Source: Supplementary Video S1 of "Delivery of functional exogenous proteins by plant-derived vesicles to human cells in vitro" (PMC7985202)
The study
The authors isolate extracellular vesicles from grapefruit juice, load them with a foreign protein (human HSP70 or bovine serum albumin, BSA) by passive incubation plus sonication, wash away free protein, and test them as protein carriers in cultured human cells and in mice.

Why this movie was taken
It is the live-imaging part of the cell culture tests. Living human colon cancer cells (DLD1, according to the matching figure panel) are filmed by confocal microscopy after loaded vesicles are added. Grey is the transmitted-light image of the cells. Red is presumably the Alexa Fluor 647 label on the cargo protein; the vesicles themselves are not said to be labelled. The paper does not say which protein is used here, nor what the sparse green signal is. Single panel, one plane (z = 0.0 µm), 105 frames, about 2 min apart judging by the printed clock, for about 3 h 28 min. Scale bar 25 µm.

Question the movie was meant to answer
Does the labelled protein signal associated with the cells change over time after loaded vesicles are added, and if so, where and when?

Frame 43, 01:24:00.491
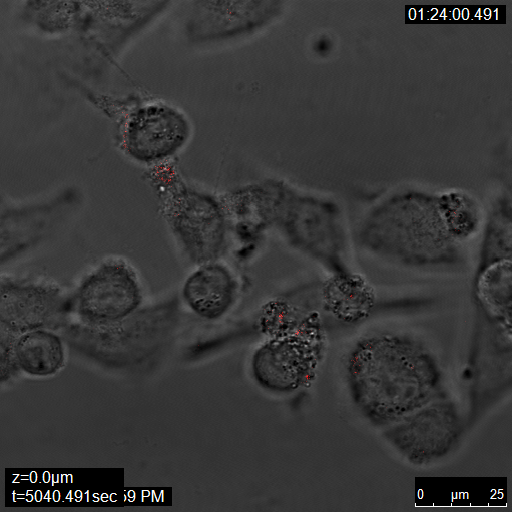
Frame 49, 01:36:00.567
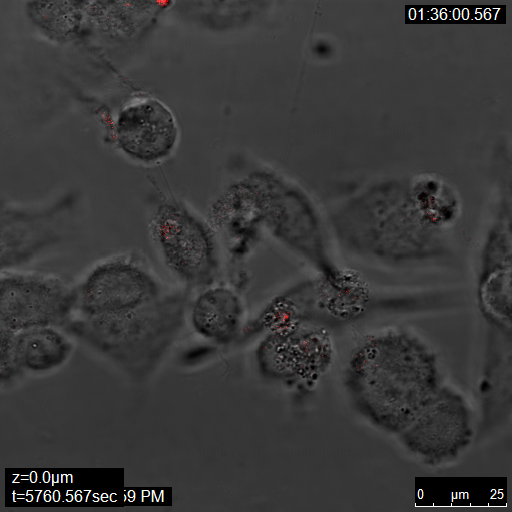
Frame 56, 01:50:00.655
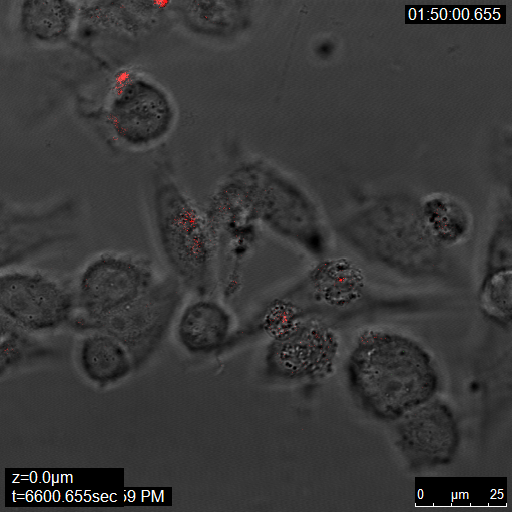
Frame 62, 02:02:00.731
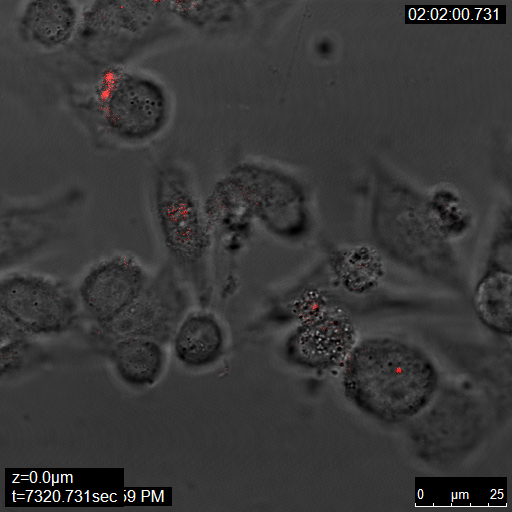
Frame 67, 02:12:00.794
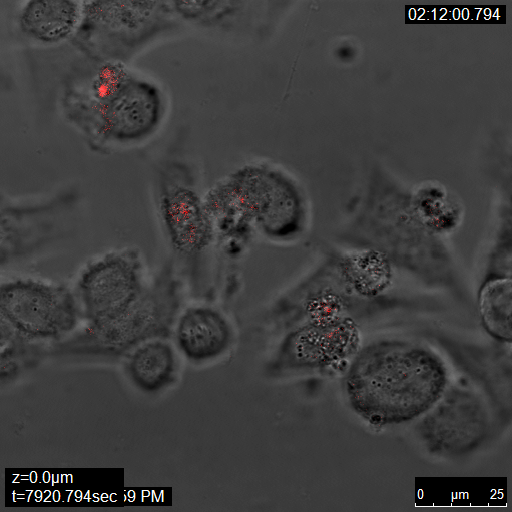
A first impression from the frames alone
A dense cargo cap forms at a site marked beforehand by a refractile membrane cap and a brief label flash. Seen: the rounding cell has a pale refractile cap at the tether base. Label flashes there at 86 min and vanishes. Specks return by about 100 min, become a dense patch from 104, and join older trailing label into one marginal band by about 122. Most granular bodies do not gain label in parallel at 100-110 min, so a field-wide focus change explains it poorly. Known: crosslinked surface ligands can be swept into a cap by cortical flow, and retracting cells retrieve membrane from fibres. Inference: multivalent vesicles may be capped, or collected from the retraction fibres and substrate, at a membrane reservoir. The background predicts uptake, not polar capping. A local change in height is the main alternative.

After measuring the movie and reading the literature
A labelled patch recurs on one rounded cell
On one rounded cell, labelled protein appears, vanishes and reappears at about the same spot before staying; because a lobe there was already labelled 40 minutes before the "first" flash, the movie does not show a cap forming from nothing, and a piece of cell surface moving in and out of the single optical slice is a likely but unproved reason.

The movie follows colon cancer cells given grapefruit vesicles carrying dye-labelled protein, in one confocal plane. The first reader saw label flash at a refractile cap on one rounded cell, vanish, and return as a dense patch, and suggested capping or collection at a membrane reservoir.

First, the limits. This is one cell in one movie. Whether the patch forms or merely enters the plane needs a z-stack, which does not exist. My substitute, comparing label with transmitted-light sharpness at the cap, did not confirm sectioning: levels are negatively related (rho -0.70) and frame-to-frame changes show no significant relation (0.27, p 0.16). An earlier version was null. Sharpness is a poor readout here: over seven other regions it relates to label positively in three, negatively in two and not in two.

The described sequence is real. Cap signal is 67 units at frame 43, 7,162 at 44, 430 at 45, about 100 until 50, 8,086 at 53, and mostly above 13,000 from 66 to 76, against 2.5 in background discs. The patch joins the lateral band by about frames 61-66. Three granular bodies do not step at 53, as the reader said.

The history was incomplete. At 46-50 min a refractile lobe at the tether insertion of the same cell already carries 2,400-4,350 units, with almost none in adjacent frames although a pale lobe is visible. So there are three labelled episodes, and the 86 min flash is not a first mark. That they are one structure is inferred.

A labelled lobe moving through the plane explains abrupt loss and return. One neighbouring cell blurs and loses label at frames 46-51, then sharpens and regains it at 52, though it also partly leaves the frame. I put this at about half. Real local gain is the main rival: positive pixels are brighter later (about 65, then about 100) and total field label rises several-fold. Active capping has no positive evidence: lateral label is not depleted as the cap appears, and no particles were seen running along the tether, although two-minute sampling could miss them.

The paper reports only increasing signal, but its Figure 5K shows the later patch on this cell in three panels, and Figure 5I shows dense peripheral clusters on other cells. Particle transport along retraction fibres, exosome deposits on them and membrane domains at fibre bases are known. What remains is the on/off history of one patch, with cause untested.

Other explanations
1. Real local gain at the tether pole, by collection of surface-bound vesicles along fibres or by trafficking (about 0.3). For: brighter positive pixels, enlarging and persistent patch, no correlated focus signal at the cap. Against: label already there at 46 min, and gain alone does not explain loss within one 2-min step; no procession along the tether seen in the frames viewed, though sampling is slow.
2. Active capping by cortical flow (about 0.08). For: one-sided patch on a rounded cell. Against: lateral label is not depleted as the cap appears (3,256 at frame 53, 4,481 at 55) and the gap closes only later. Untested: no inhibitor, no surface marker.
3. A free aggregate landing, leaving and landing again (about 0.09). For: a dense red ball comes and goes at the top edge from frame 48. Against: cap label overlies the refractile lobe in each of 3 episodes.
4. Gain, display change or splice (about 0.03). Against: median grey and background chroma do not step at 44 or 53.

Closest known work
Nearest: PMC7985202 (opened), the source, whose Fig. 5K already shows the later patch on this cell. What is left as new is only its on/off history in 1 cell.
Nearest mechanism: PMC2518865 (opened), HPV-16 particles carried along filopodia and retraction fibres to the cell body by actin flow. Same: surface particles at fibres. Differs: tracked single particles and inhibitors; here no transport is resolved.
PMC7190671 (opened): exosome deposits on retraction fibres and at the rear of moving cells, uptake after filopodial contact. Differs: cell-derived exosomes, pH reporter.
PMC4910015 (opened): GM1, active beta1-integrin and caveolin-1 enrich at the cortex at the base of retraction fibres in mitotic rounding. Differs: endogenous markers, not added cargo.
PMC2009276 (opened): concanavalin A redistributes receptors on tumour cells; ultrastructural abstract.
PMC6296015 (opened): 3D vesicle uptake in endothelial cells, perinuclear.
Heusermann 2016 (filopodial surfing): seen only as a citation, not opened.

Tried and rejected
Focus at the cap, tested four ways (lobe texture, cap-sector texture, cell-interior texture, vacuole polarity): none supports gating by frame-to-frame change, and levels are null or negative. I therefore withdrew "artefact" as the verdict and lowered the sectioning probability from 0.7 to 0.5. Gain or display change: rejected at 44 and 53; the field-wide rise at 46-47 is unexplained. Apparent gain in the arch-shaped cell at 53 (3,978 to 9,206) is partly label crossing a box edge from the spindle cell (4,938 to 2,075) and was not used. Cap sectors split the patch after frame 60, so late values are approximate. Lobe positions before frame 36 rest on hand-set anchors. Ten searches found no paper on polar capping of added vesicles; that is a limited search.

